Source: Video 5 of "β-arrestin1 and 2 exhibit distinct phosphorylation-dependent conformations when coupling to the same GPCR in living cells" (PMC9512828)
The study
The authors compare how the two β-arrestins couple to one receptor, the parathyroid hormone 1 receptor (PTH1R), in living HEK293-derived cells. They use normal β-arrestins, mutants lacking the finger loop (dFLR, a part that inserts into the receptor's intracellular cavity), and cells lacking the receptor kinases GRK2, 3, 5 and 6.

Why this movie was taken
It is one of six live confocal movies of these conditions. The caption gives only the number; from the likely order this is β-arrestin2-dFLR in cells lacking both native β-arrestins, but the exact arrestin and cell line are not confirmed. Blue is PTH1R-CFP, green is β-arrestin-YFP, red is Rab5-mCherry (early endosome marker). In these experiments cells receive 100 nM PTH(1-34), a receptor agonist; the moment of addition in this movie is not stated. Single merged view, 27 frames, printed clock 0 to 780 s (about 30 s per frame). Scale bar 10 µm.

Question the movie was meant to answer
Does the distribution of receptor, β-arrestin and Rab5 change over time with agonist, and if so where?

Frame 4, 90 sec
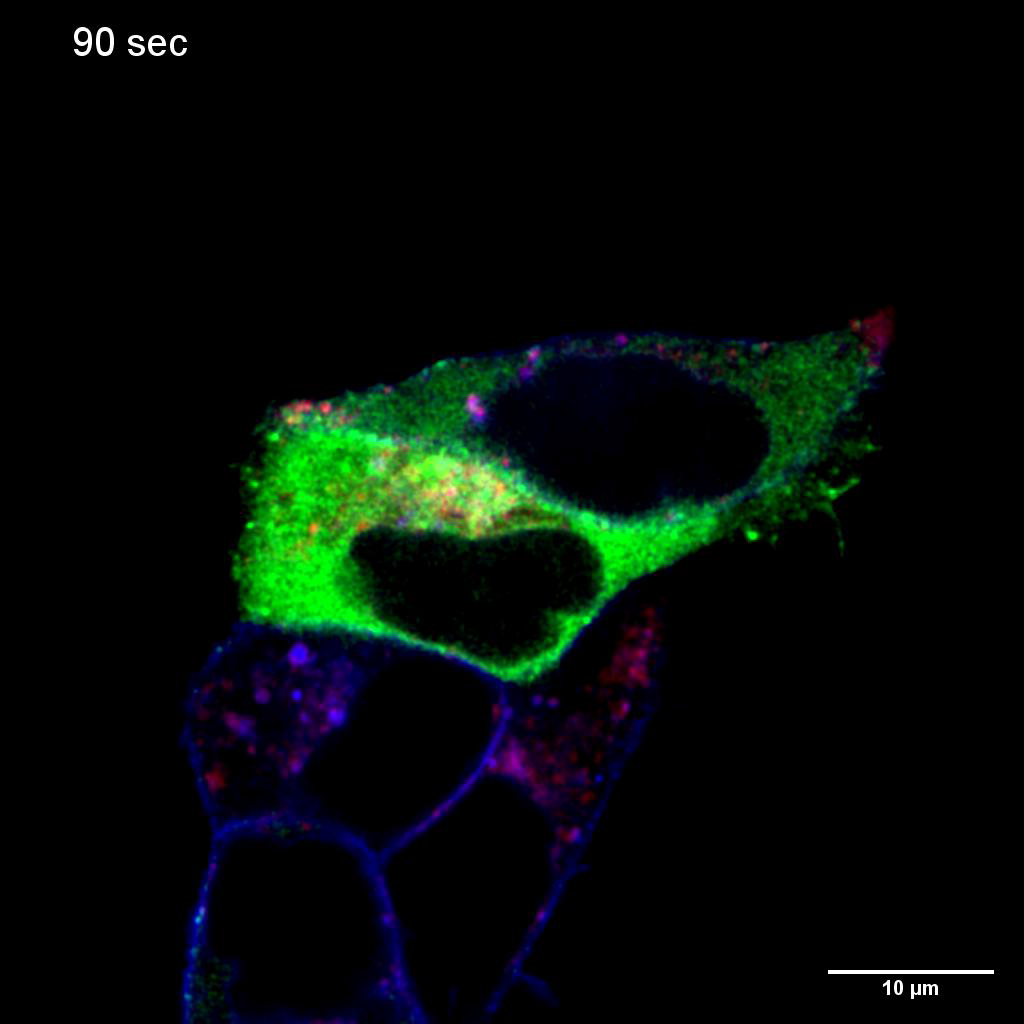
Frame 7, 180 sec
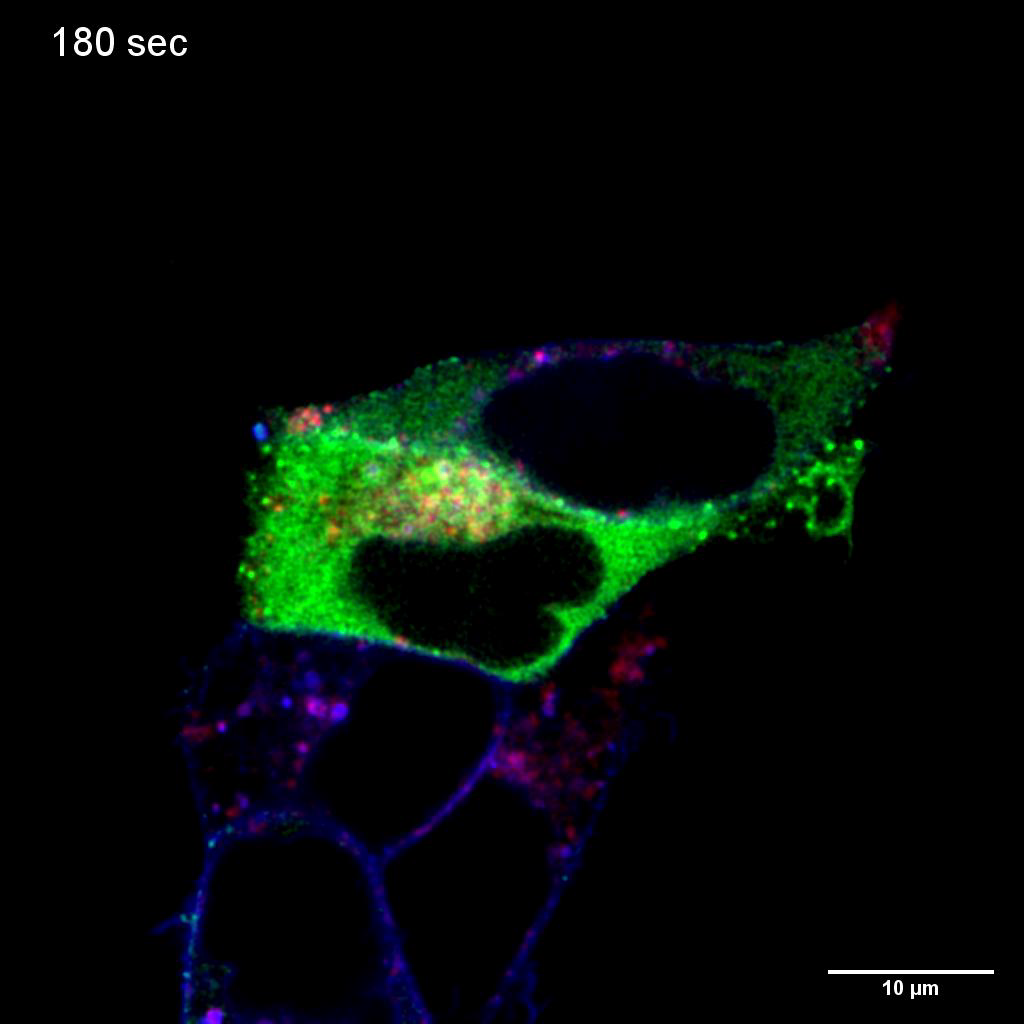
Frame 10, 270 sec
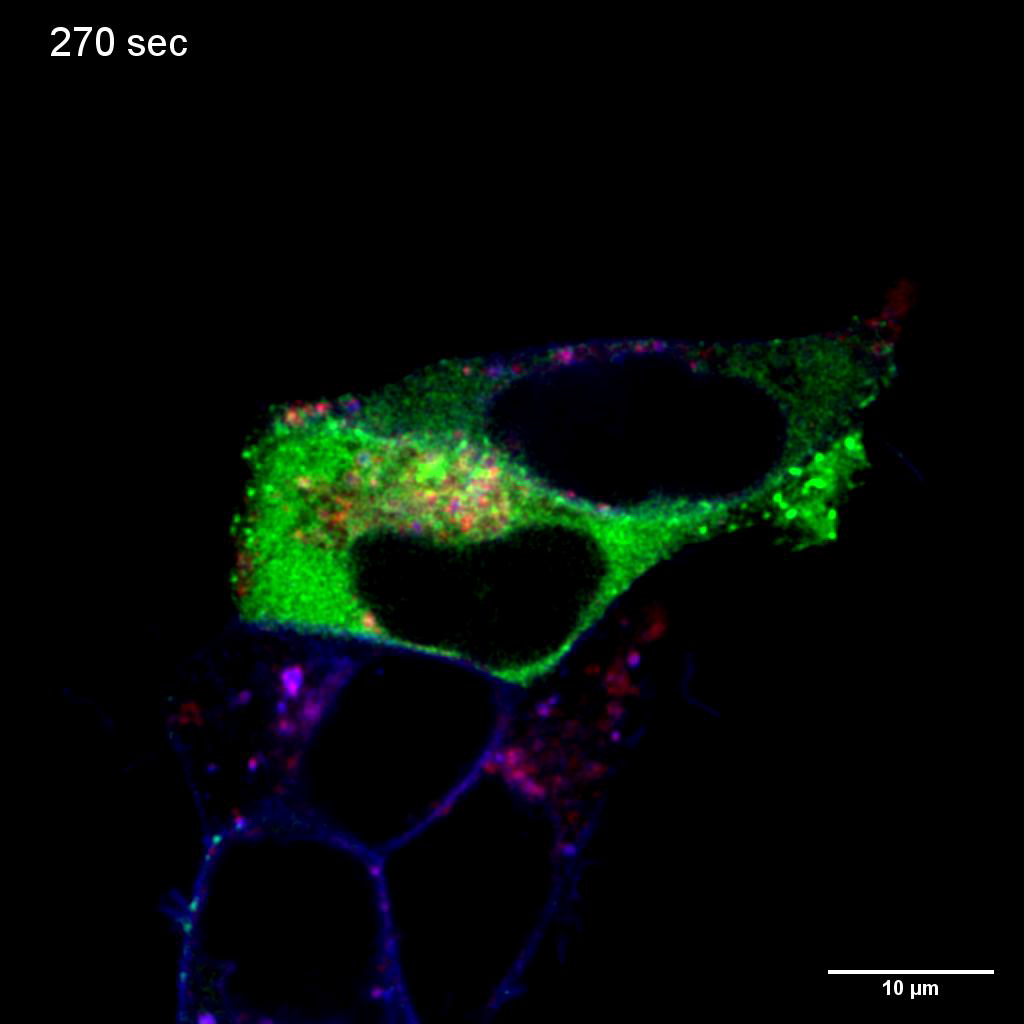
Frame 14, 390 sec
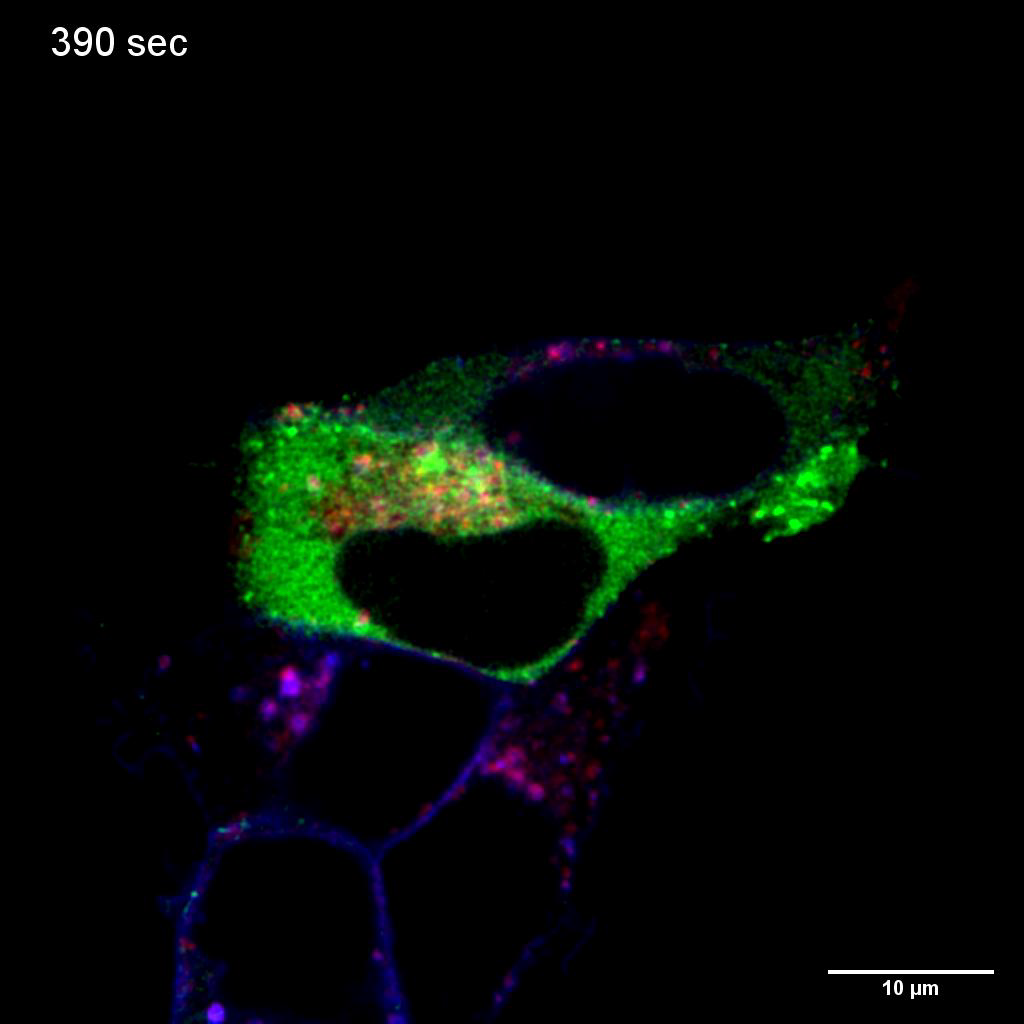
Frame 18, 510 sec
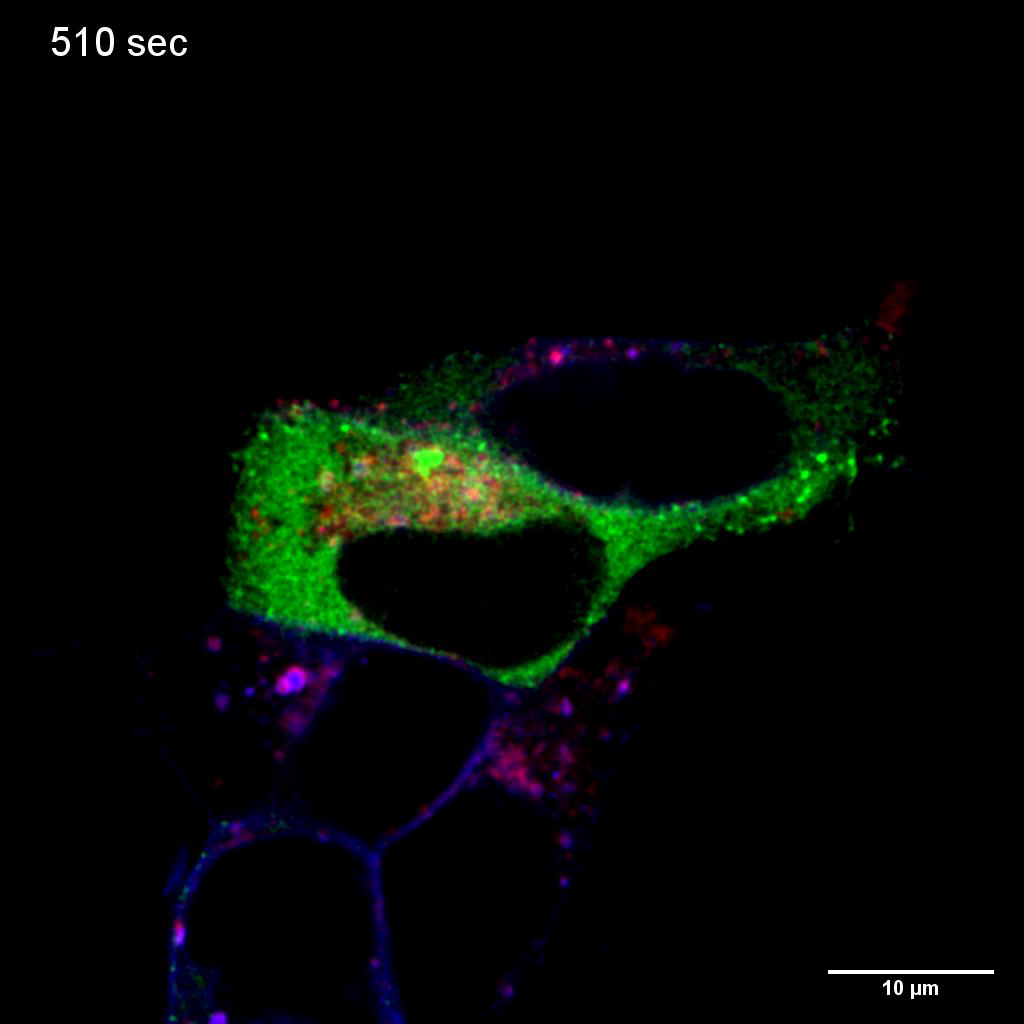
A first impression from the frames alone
Β-Arrestin stays in surface puncta while PTH1R fills Rab5 vesicles beside them. Seen: arrestin spots sit on the PTH1R-lined border from 60 s to the end. PTH1R–Rab5 vesicles appear from 180 s and multiply from 300 s without visible arrestin, including vesicles directly beneath surviving spots (450, 750 and 780 s). Established: class B receptors such as PTH1R usually carry arrestin into endosomes. Inference: arrestin may act catalytically at the membrane and let go before or at scission, or the receptor may use an arrestin-independent route. Having both pools side by side in one low-expressing cell makes this cleaner than the bright cells, where cytosolic arrestin hides the answer.

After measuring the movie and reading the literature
Loop-less arrestin stays at surface, receptor in endosomes
In one weakly labelled cell, arrestin forms spots at the cell edge while nearby receptor-filled endosomes hold almost none of it; this is what the paper itself reports for an arrestin lacking its finger loop, and the movie does not show when or where arrestin lets go.

The mechanism cannot be tested here: 0 arrestin spots were followed into a vesicle, frames are 30 s apart, and the construct is inferred rather than printed.

A receptor that binds arrestin tightly normally carries it inward. PTH1R is such a receptor (established). The first reader saw the two part company in one faint cell of Movie 5: arrestin in spots on the edge, receptor in Rab5 vesicles inside.

The pixels largely agree. Arrestin spots appear on the receptor-lined border at 60 s and persist, falling from about 4 to 2 per frame. Receptor-Rab5 vesicles are essentially missing before 180 s and fill more area later. Their arrestin is very low: 0 of 42 detections pass a threshold that 69 of 91 pass in a faint Movie 1 cell with similar starting arrestin and equally bright spots. Low expression therefore does not explain the empty vesicles. These are repeated views of a few vesicles in one cell.

Three details need correcting. Total absence is not proven: vesicles are greener than shifted cytosol in 26 of 29 detections, but only 13 are significant, and one of two arrestin-negative neighbours overlaps. A real trace is thus unsettled. The first vesicles were not seen forming; they are already large and cut by the image edge. 'Directly beneath' holds at 450 and 750 s (about 1 µm), not at 780 s (3.6 µm).

The likely reason is the construct. Arrestin here is kept out of the nucleus, as in Movie 4, the likely wild-type β-arrestin2. Movie 4 puts arrestin on its vesicles; Movie 5 does not. With the movie order, this fits β-arrestin2 without its finger loop. Across 4 likely mutant cells, all have less vesicle arrestin than 4 likely wild-type fields, although Movie 2's right cell is less complete (36 of 167). So the departure from normal PTH1R trafficking is expected for a weakly binding mutant.

The paper says this itself: the mutants reach the membrane but show reduced co-internalisation. Fig. 1e shows edge spots with separate receptor-Rab5 vesicles, and Supplementary Fig. 1e is flat for this mutant.

The catalytic idea finds no support: the paper reports that β-arrestin2-dFLR does not significantly raise receptor-Rab5 colocalisation. Arrestin-independent or pre-existing vesicles are at least as likely, since neighbours without visible arrestin hold them from time zero. That half of the reader's inference is plausible but unproven.

Verdict: a real pattern, counted in one cell and echoed in a few, already reported and plotted by the authors.

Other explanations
1. Catalytic arrestin that drives uptake and lets go before or at scission: about 10% as a contribution. For: spots and receptor vesicles coexist. Against: 0 spots followed into a vesicle; the paper finds β-arrestin2-dFLR does not significantly support receptor-Rab5 colocalisation (Fig. 1i). Needed test (fast TIRF with clathrin/dynamin) cannot be run here.

2. Arrestin-independent or constitutive uptake as source of much vesicle receptor: about 60%, compatible with the best explanation. For: arrestin-negative neighbours hold PTH1R-Rab5 vesicles from 0 s; no-arrestin cells keep a modest rise (about 1.5-fold read from Fig. 1i). Against: vesicle area rises in this cell but not in neighbour N1, though little cytoplasm is visible.

3. Existing vesicles entering from below the frame or into focus: about 50% for the early vesicles. For: frames 7-8 at the image edge. Against: later bodies lie at the border, away from that edge.

4. Detection limit or bleaching hiding arrestin: about 5%. Against: surface spots (mean 67) remain in the same movie, and the faint Movie 1 cell is a working positive control.

5. Residual vesicle green is bleed-through or patchy cytosol, not bound arrestin: about 50%. For: N1 overlaps and only 13 of 29 detections beat shifted cytosol. Against: N2 is lower and 26 of 29 exceed the shifted mean.

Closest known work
PMC9512828 (source, opened): nearest. Same constructs, receptor and readout; states and plots membrane recruitment with reduced co-internalisation. Left as new here: only a low-expression match against wild type in single cells, and an unsettled trace of green on vesicles.

PMC10907292 (opened, passages): VIPR1, a related receptor, enters without β-arrestin although it recruits it to the surface and then endosomes. Same: arrestin recruitment need not drive uptake. Differs: VIPR1 keeps wild-type arrestin in endosomes. Summarises that PTHR1 normally keeps arrestin bound, and that arrestin promotes TSHR uptake before dissociating.

PMC5105198 (opened, passages): β2V2R lacking its third intracellular loop, hence core contact, recruits β-arrestin1 more weakly but still internalises. Same: core contact not needed for surface recruitment. Differs: receptor mutated, not arrestin; another receptor.

PMC9681205 (opened; passages returned were reference-list entries, including Eichel 2016 and 2018 on arrestin at clathrin structures after receptor dissociation and catalytic activation): a lead for the catalytic model, not a test on PTH1R.

PMC10447241 (search abstract only): tail-engaged arrestin at the glucagon receptor.

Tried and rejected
Detection failure: rejected with the faint Movie 1 cell (69 of 91 vs 0 of 42). Firm claim of residual arrestin on vesicles: withdrawn, since N1 overlaps and only 13 of 29 detections pass the shift test. Complete absence: not proven either. Sudden local formation at 180 s: not upheld. Per-cell vesicle counts as proof of agonist-driven uptake: inconclusive. A check neighbour bootstrap: discarded, scale bar contamination; repeated without it in a check. Blue reaches 255 in this crop, so G/B may be slightly overestimated on the brightest vesicles, which does not weaken the depletion.

